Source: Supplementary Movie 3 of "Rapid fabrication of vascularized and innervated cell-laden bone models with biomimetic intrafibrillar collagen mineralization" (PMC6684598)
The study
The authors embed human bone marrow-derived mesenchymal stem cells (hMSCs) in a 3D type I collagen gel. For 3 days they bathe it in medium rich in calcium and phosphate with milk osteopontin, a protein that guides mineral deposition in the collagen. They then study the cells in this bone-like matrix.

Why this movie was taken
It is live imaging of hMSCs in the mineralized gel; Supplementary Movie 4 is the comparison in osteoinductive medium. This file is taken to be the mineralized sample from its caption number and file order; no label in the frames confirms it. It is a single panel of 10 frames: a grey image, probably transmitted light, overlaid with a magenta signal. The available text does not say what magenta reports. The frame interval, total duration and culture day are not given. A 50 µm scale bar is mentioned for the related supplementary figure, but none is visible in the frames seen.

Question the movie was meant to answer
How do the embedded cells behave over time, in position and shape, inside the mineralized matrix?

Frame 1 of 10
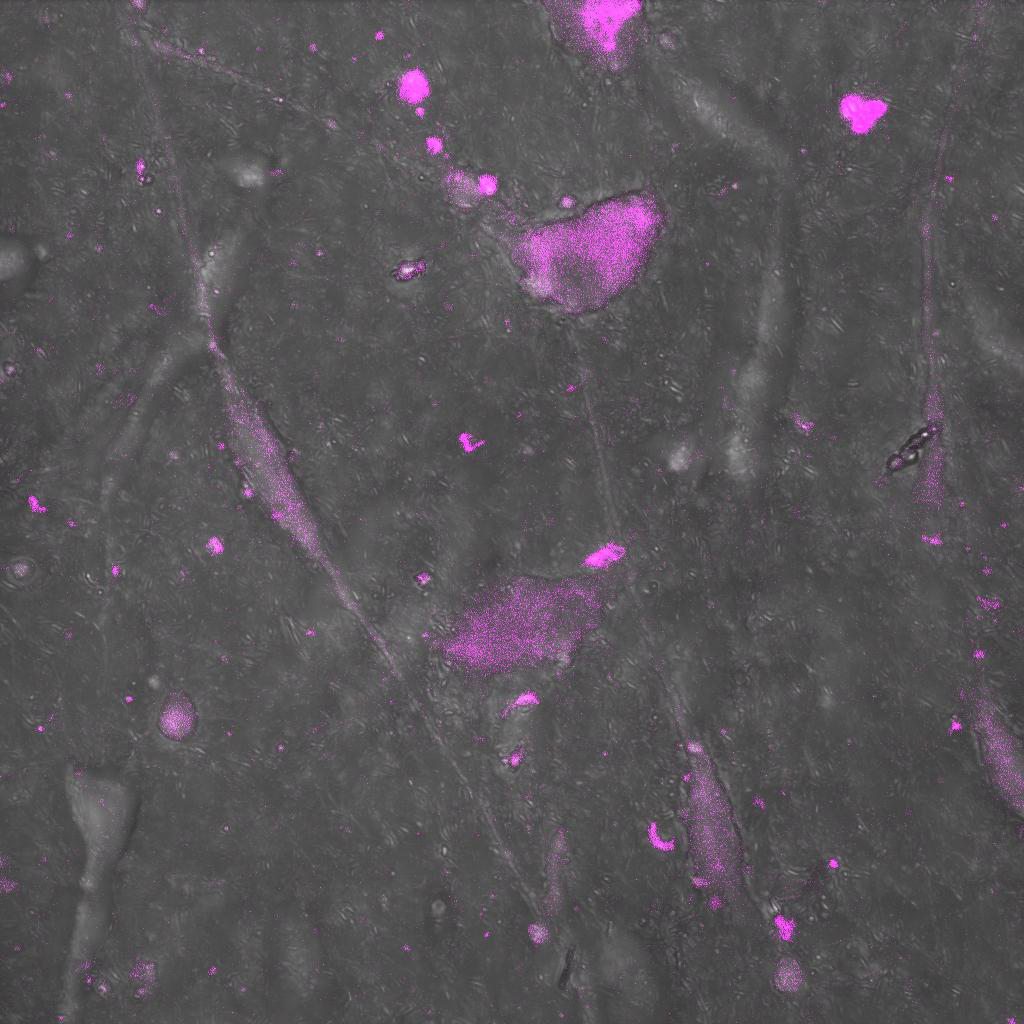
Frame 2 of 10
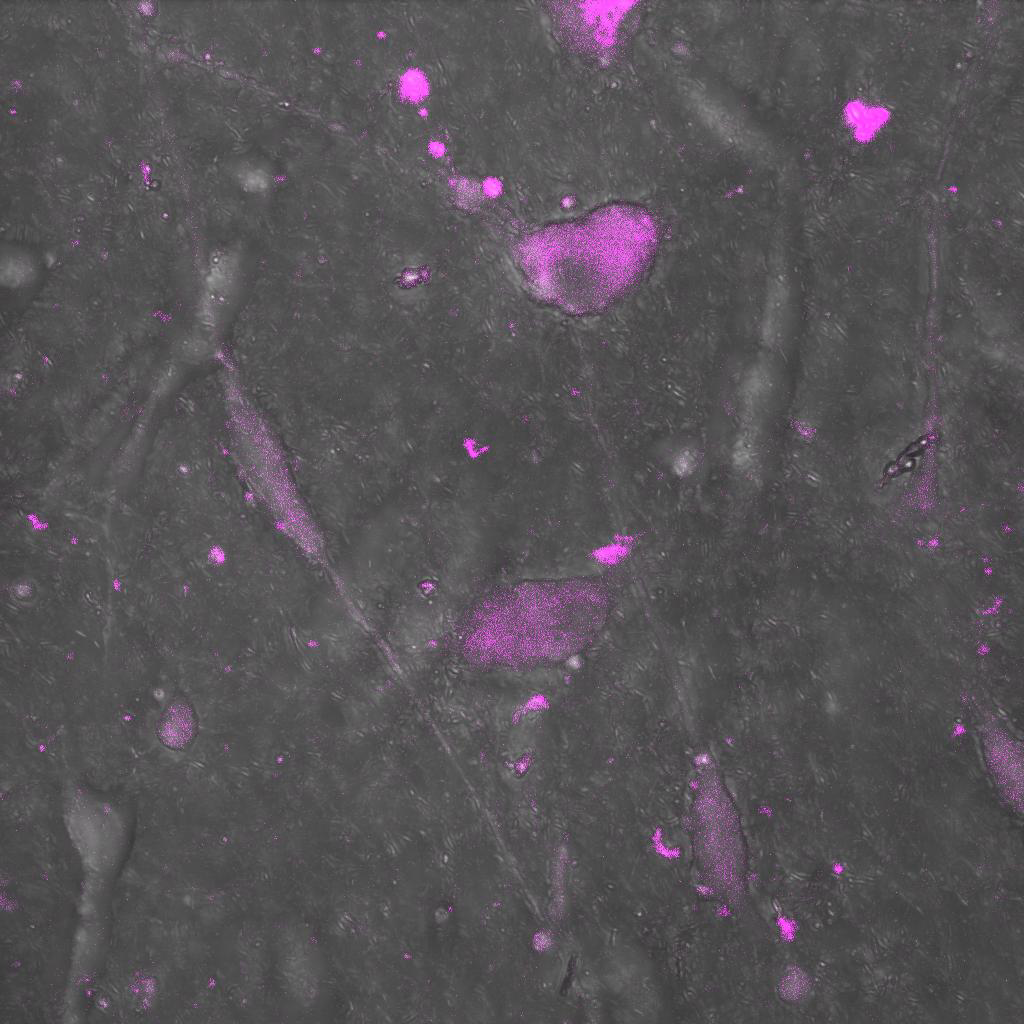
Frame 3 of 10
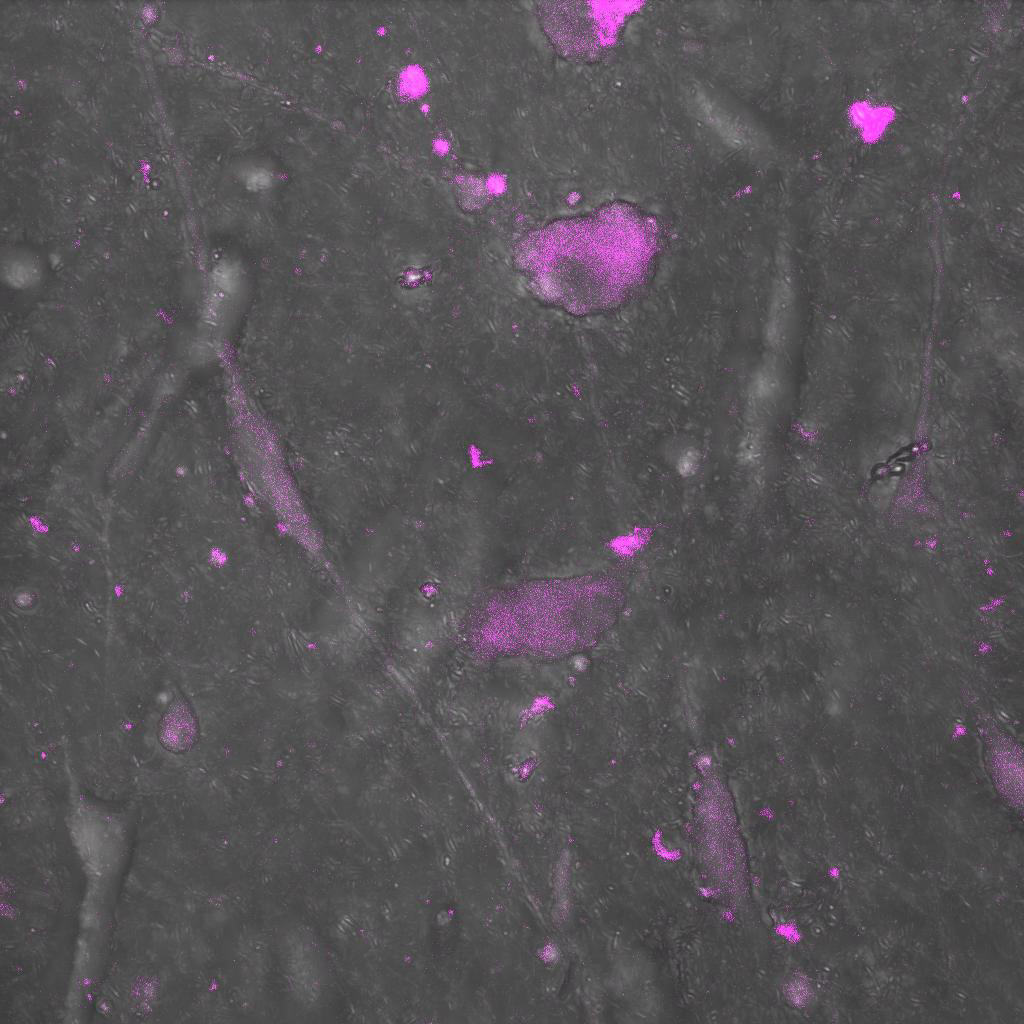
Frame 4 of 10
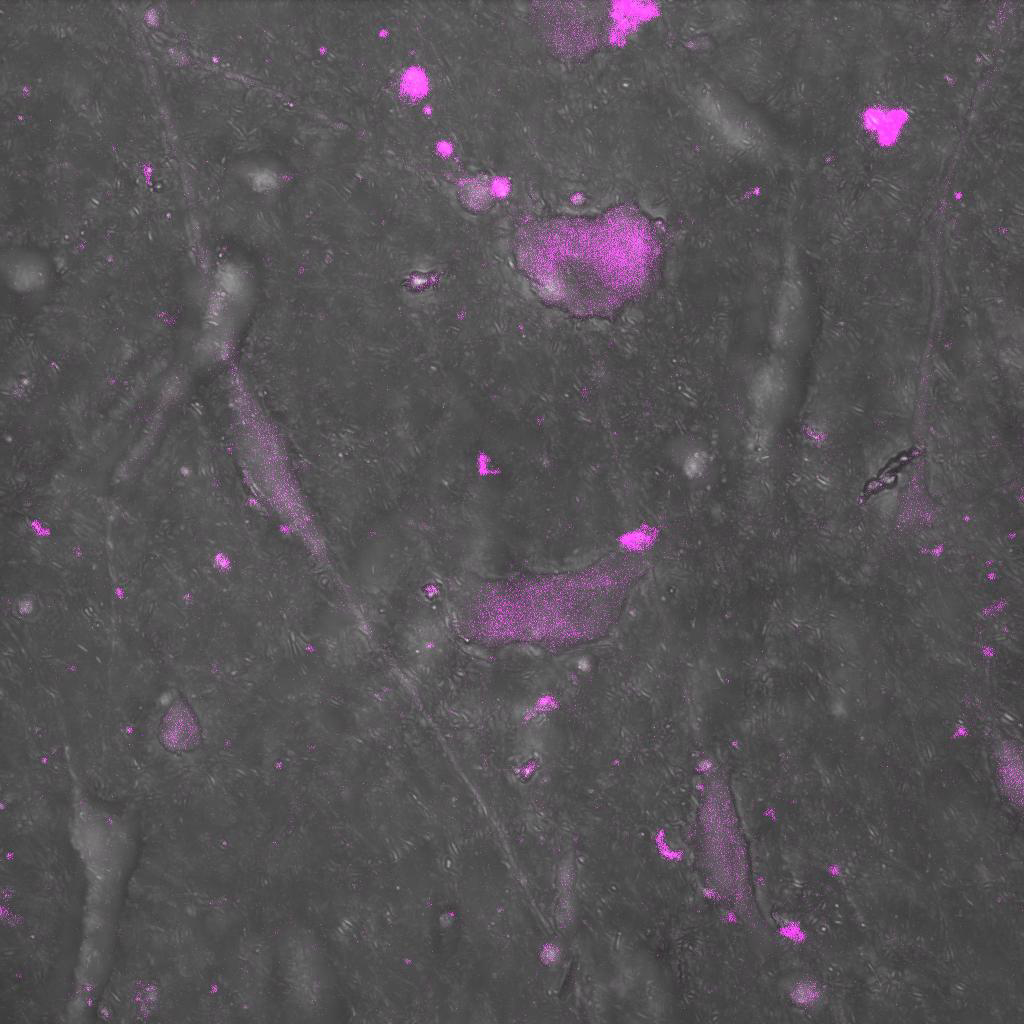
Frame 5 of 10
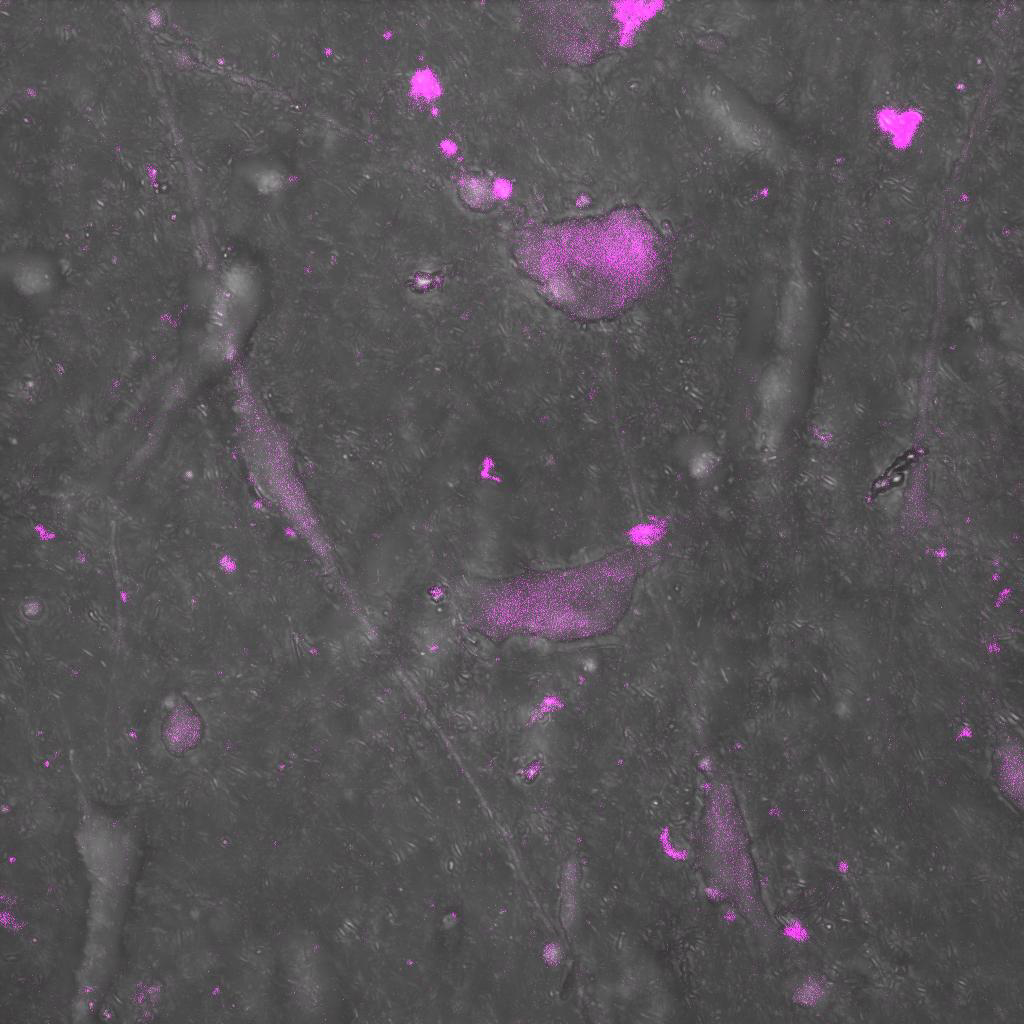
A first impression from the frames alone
The 'stationary' bright cell slips backward against its own matrix. Seen: the cell body hardly moves sideways across the field. The bead at its rear side, the dot just above its upper margin, the fleck beyond its opposite side and the V-shaped particle below all travel away from the long spindle, by roughly a sixth to a third of the cell's width (judged by eye). In the matrix frame the cell therefore moves toward the bead chain, opposite to the advancing cell. This revises the earlier notes, which called it in place using field position. Inference: the cell may be migrating slowly, or may be anchored to a deeper layer while gel slides past it. The repeated edge remodelling could then be part of slow locomotion.

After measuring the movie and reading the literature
Bright cell creeps backward in drifting gel
One stem cell that looks parked is riding in a gel that drifts and stretches; once the gel's motion is subtracted, this one cell of the four tracked shifts back about 9 micrometres in 90 minutes, pulling in on one side and spreading on the other, though no depth images exist to rule out gel sliding past it.

The decisive missing test is depth: with no z-stack, gel sliding past the cell cannot be excluded. What follows rests on one cell, 1 of 4 tracked in this movie.

A cell is stationary only relative to something. In this movie the collagen moves by a median of 30 px right and 23 px down over ten frames and deforms as it does so. Frames are 10 min apart and a pixel is about 0.31 µm.

The bright compact cell hardly moves sideways in the field but drifts 16-23 px down. Gel texture around it predicts 32,19 px. The difference grows steadily to -28,+4 px, about 9 µm, and is leftward against gel on each of four sides. Gel motion predicted at 228 other holes errs by under 4 px SD per axis, with a largest error of 20 px. Two spindles in the same field follow their gel, and the openly migrating cell is recovered at +40,-54 px. The reader's observation is real, although some chosen particles, notably the tumbling V, are poor markers.

The edges show how. Measured against adjacent gel, the right edge withdraws at four of four heights, most at the collapsing upper-right arm. The left edge extends by 16-17 px at three heights and by 2 px at the fourth. The nucleus-like dark region lags gel by roughly 16-27 px, while a granule at the lower left edge stays within about 3-10 px of it. The simplest reading is a slow rearward shift of the body, by spreading on one side and withdrawal on the other. Whether this is locomotion or a change of shape is untested.

I first read the gel's stretching across the cell as elastic release. That failed: separation as large occurs at 41 of 270 other places, so no force claim is made. Fading dye and falling texture correlation also leave room for some focus change.

In Movie 4, 0 of 5 tracked cells or spots move more than about 7 px against gel, but medium and field differ, so this neither replicates nor refutes.

The paper shows these frames and says cells move and processes protrude and retract, but follows another cell against lines fixed in the field. The nearest work opened, on bladder cancer cells in collagen, already measures retraction together with fibre displacement; osteoblast-lineage cells move at similar speed. What remains is a modest single case and a practical point: motion in this movie should be measured against local gel.

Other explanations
1. Cell attached at another depth while gel slides or shears past (about 22%). For: steep spatial gradients in gel motion; transmitted light integrates depth; left and right edges both shift left. Against: two spindles follow their gel; the granule follows gel while other parts do not; the edges shift unequally. Not excluded.

2. One-sided withdrawal with the rear fixed (about 12%). For: granule and lowest left edge stay with gel; upper-right arm collapses, tip y 211 to 237 in frames 1-5. Against: left edge extends 16-17 px at 3 of 4 heights.

3. Focus change through a tilted cell (about 10%). For: magenta falls 49.5 to 34.7 in this cell and in three others; texture correlation falls to 0.37; rings appear round the pale blob. Against: transmitted outline and fluorescence agree; spindles stay put.

4. Stage drift or tracking noise (about 1%): excluded by local registration, 228 holes and cell controls; one hole error reached 20.1 px, still below 28.

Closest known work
Nearest: PMC9098560 (opened, passages): bladder cancer cells migrating in 3D collagen, 10 min intervals, fibre displacement measured by phase correlation, with rear retraction and front protrusion. Same: cell movement judged together with measured gel displacement. Differs: cancer cells, unmineralized gel, true 3D.

PMC6946139 (opened, passages): retracting endothelial protrusions and gel displacement, with drift registration; differs in cell, gel and 3D method.

PMC6759523 (opened, passages): osteoblast-lineage cells at 4.8 µm/h in early cultures, physically reshaping collagen. Similar speed to about 6 µm/h here; different species and matrix.

PMC2764386 and PMC5456744: search abstracts only (fibroblast protrusion and gel contraction; fibroblasts in mineralized gels).

Left as new: only one hMSC's displacement measured against local gel in mineralized collagen. I found no such measurement in five searches, which does not prove absence.

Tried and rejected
Rear anchoring with gel recoil, my first explanation: rejected after the edge test and field-wide comparison. At the cell, right-left separation is 13 px along x; 41 of 270 other places equal or exceed it, and along y 12 of 244; along y at the cell it is -7.5 px.

Whole-frame phase correlation: unsuitable, since gel deforms. Magenta threshold of 10 or less for the whole outline: merges with beads. Single particles as markers: the V turns; the dot above moves down 7 px while gel above moves 22. Automatic transmitted-light contour cuts corners, especially at the left edge, and used alone shows the left bound at 518 then 525 px; centroid only used as a check. Nucleus template at (285,575) failed forward-backward closure (11 px).

